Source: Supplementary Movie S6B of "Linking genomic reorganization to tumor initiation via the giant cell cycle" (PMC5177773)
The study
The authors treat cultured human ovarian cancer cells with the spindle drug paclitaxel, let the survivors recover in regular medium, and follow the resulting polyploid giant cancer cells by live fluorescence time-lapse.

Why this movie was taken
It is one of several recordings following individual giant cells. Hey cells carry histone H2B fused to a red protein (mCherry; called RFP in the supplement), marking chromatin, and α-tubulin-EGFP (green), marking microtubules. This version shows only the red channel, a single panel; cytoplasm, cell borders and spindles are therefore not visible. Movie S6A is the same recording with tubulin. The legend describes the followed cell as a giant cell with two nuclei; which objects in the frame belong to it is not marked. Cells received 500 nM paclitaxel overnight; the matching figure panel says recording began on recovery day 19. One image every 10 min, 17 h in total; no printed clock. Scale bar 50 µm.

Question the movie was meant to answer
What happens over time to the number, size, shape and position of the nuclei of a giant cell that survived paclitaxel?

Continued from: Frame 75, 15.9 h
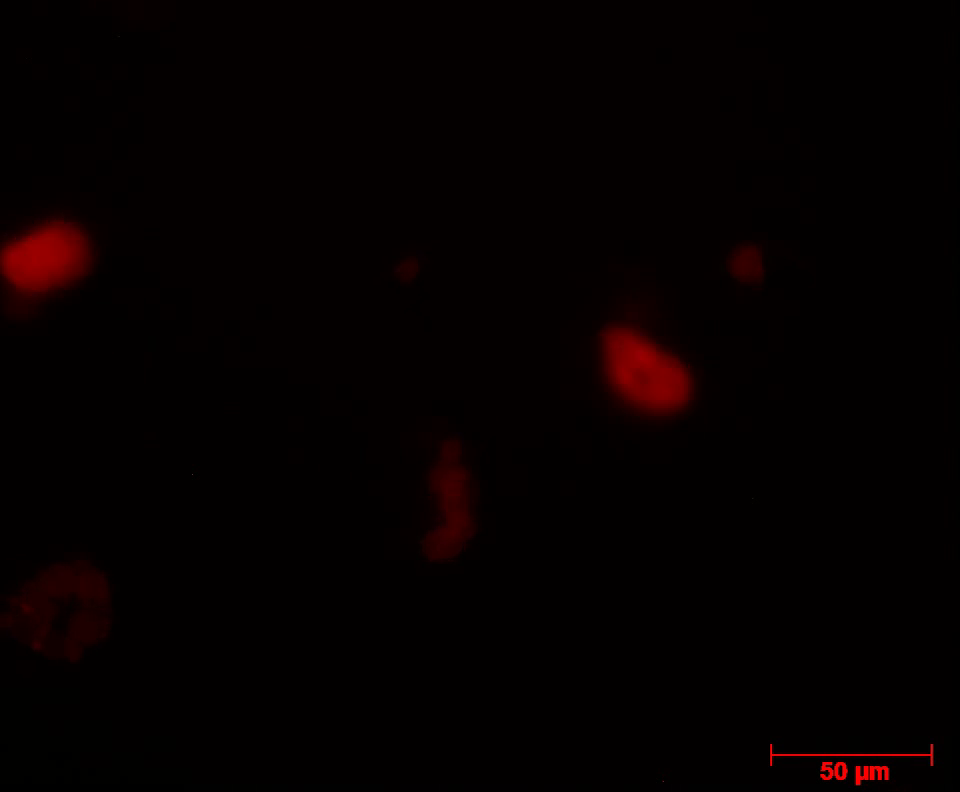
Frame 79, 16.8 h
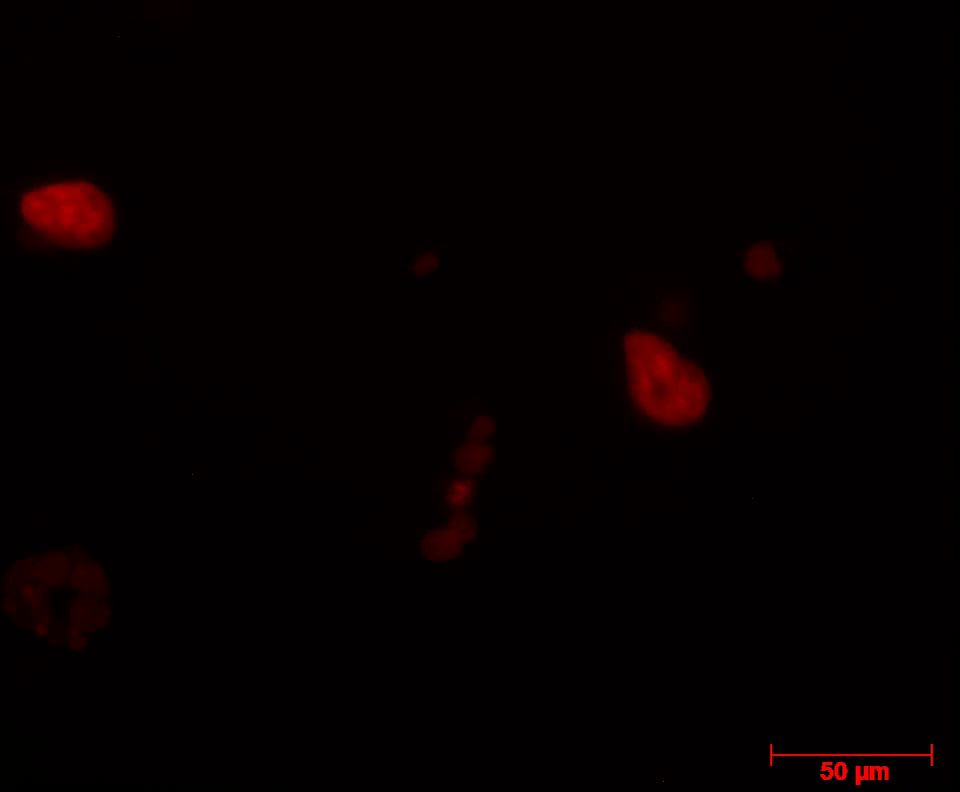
Both giants remain whole and in interphase, about 191 µm apart. The distant nucleus moves steadily, about 15 µm overall, and stays a 29 by 20 µm oval; its mottling returns with focus, excluding condensation at 15.9 h. Its dim companion follows, partly hidden, so coupling still holds. The lobed giant shifts about 6 µm, mostly at the end, with a shallow indentation and a persistent dark spot. The haze near its narrow end is unresolved chromatin, not shown budding.

The apparent column separates into a chain of about five lobes, so its continuity at 15.9 h was partly overlap and blur. Its brighter body shows at 16.1 h, fades with defocus, then returns as a clumpy piece about 8 µm across, with dark gaps around it. In the tubulin version this compact, bright body is wedged between two separate small cells, one rounded and one spindle-shaped. Lasting compaction in a contracted cell suits early death or a mitotic arrest; no anaphase is seen. The neighbour's ring resolves into many rounded lobes and small bright foci around a centre that contains tubulin but no chromatin, supporting multimicronucleation after failed segregation.

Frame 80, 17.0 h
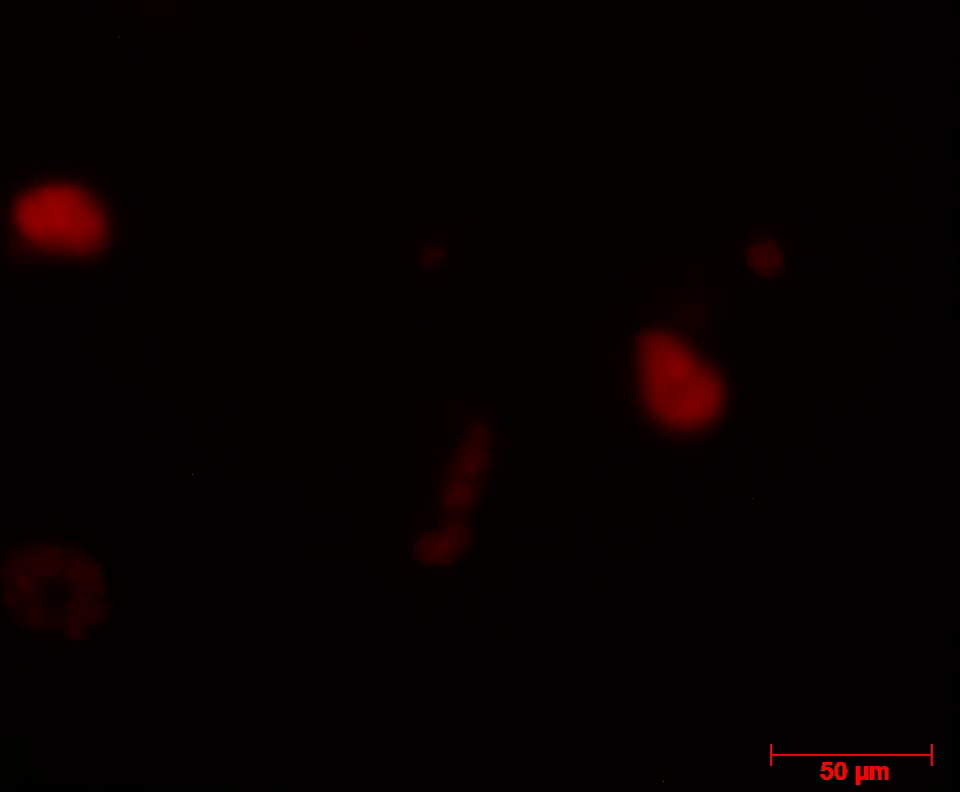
Both giant nuclei are still undivided and still moving apart. In these 10 min the lobed nucleus shifts about 4 µm and the distant one about 3 µm the opposite way, so their gap reaches roughly 197 µm, against 135 µm at the start. Both keep their size and outline, so the lost mottling and the hidden dark spot are defocus rather than condensation. The same blur smooths the small-nucleus chain and hides its bright piece, leaving its fate unresolved.

This is the 80th of 102 images. At one image every 10 min it falls near 13.2 h, so the hour labels run about 29% long and the recording continues after this point.

So far, then, the giant nuclei change shape reversibly and travel, with no visible mitosis, fission or budding. The tubulin version shows a strand joining their two cell bodies at the start, stretched ever thinner and gone by now. That fits one binucleate cell splitting its cytoplasm between intact nuclei, as traction-driven cytofission does in other cells. True cytoplasmic continuity along the strand was not tested, so two cells held by a lasting bridge would look the same. The dim companion sat in a hollow inside the distant cell and has stayed with it.

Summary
Hey cells that survived paclitaxel carry large nuclei, and H2B-mCherry reports how their chromatin is packed. Two giant nuclei, about 135 µm apart at 0 h, stay in interphase throughout, mottled and smooth-edged whenever in focus. The tubulin version of the recording shows a thin microtubule-filled strand joining their cell bodies at the start, so they probably belong to one drawn-out binucleate cell. The strand thins, becomes hard to follow after about 9.7 h, and is gone by 14.0 h: the giant appears to split between intact nuclei. The tapered nucleus becomes notched, heart-shaped at 8.2 h and band-like at 13.6 h, then fills out. The distant one repeatedly narrows and rounds while moving about 88 µm net by the last note, against 17 µm for its counterpart.

Small chromatin bodies lie at the tapered nucleus from the first images. One, in a small rounded tubulin-rich cell, separates into three pieces just after 6.0 h; these spread, dim and become lobed nuclei, so it was probably a multipolar mitosis. By the later notes several small nuclei clearly sit in their own small cells.

Times here are the labels. The file holds 102 images, so at 10 min each the last note falls near 13.2 h, and 22 images (about 3.7 h) follow. In them both giants stay undivided, the gap peaks near 209 µm and falls to about 183 µm, and the chain of small nuclei breaks up.

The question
Number: both giant nuclei persist undivided, and no frame shows a piece detaching from either; release from beneath one cannot be excluded. The small nuclei multiply, at least partly through the apparent three-way division of a small cell. Size: projected area fluctuates with flattening. In the last images the lobed nucleus is broader and dimmer than at the start and the distant one slightly smaller; volume and DNA content were not measured. Shape: changes are large and reversible, and the notch never completes fission. Position: the nuclei separate from 135 to about 197 µm by the last note, after a temporary approach at 4.9 h, as the strand between their cell bodies is stretched and lost. Cytofission of one binucleate cell fits best; two cells held by a lasting bridge would look similar.

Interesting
1. A neighbour's nucleus forms a ring of many lobes (from 10.5 h) around a centre that holds tubulin but no chromatin. Chromosomes may have re-enveloped around a spindle pole: elsewhere, segregated chromosomes bend around abnormal poles when Aurora A is inhibited (PMC12669695). The form is clear; the cause is a guess. Lamin and pericentrin staining would show whether the lobes are separate and whether centrosomes occupy the hole.

2. The distant nucleus narrows and brightens during movement, then broadens and dims (14.0–15.9 h); its total H2B signal changed by only about 2% during the first narrowing. Squeezing or rolling at constant DNA content is likely; I am moderately sure. Confocal volumes, with myosin inhibition or nucleus–cytoskeleton uncoupling, would test this.

3. The rounded small cell that appears to divide three ways lay over or beside the giant when first seen. It could be a cell riding on the giant or a product of it, formed before recording. Multipolar division after microtubule poisons is well documented (PMC10602348); the origin is open. Photoconverting H2B in the giant nucleus beforehand, then imaging in three dimensions with a membrane marker, would show it.

4. One pale small cell contracts abruptly around 14.4 h into a compact, bright body held against a spindle-shaped neighbour. Early death, perhaps with uptake by the neighbour, is my guess, because no anaphase follows. A caspase reporter would decide.

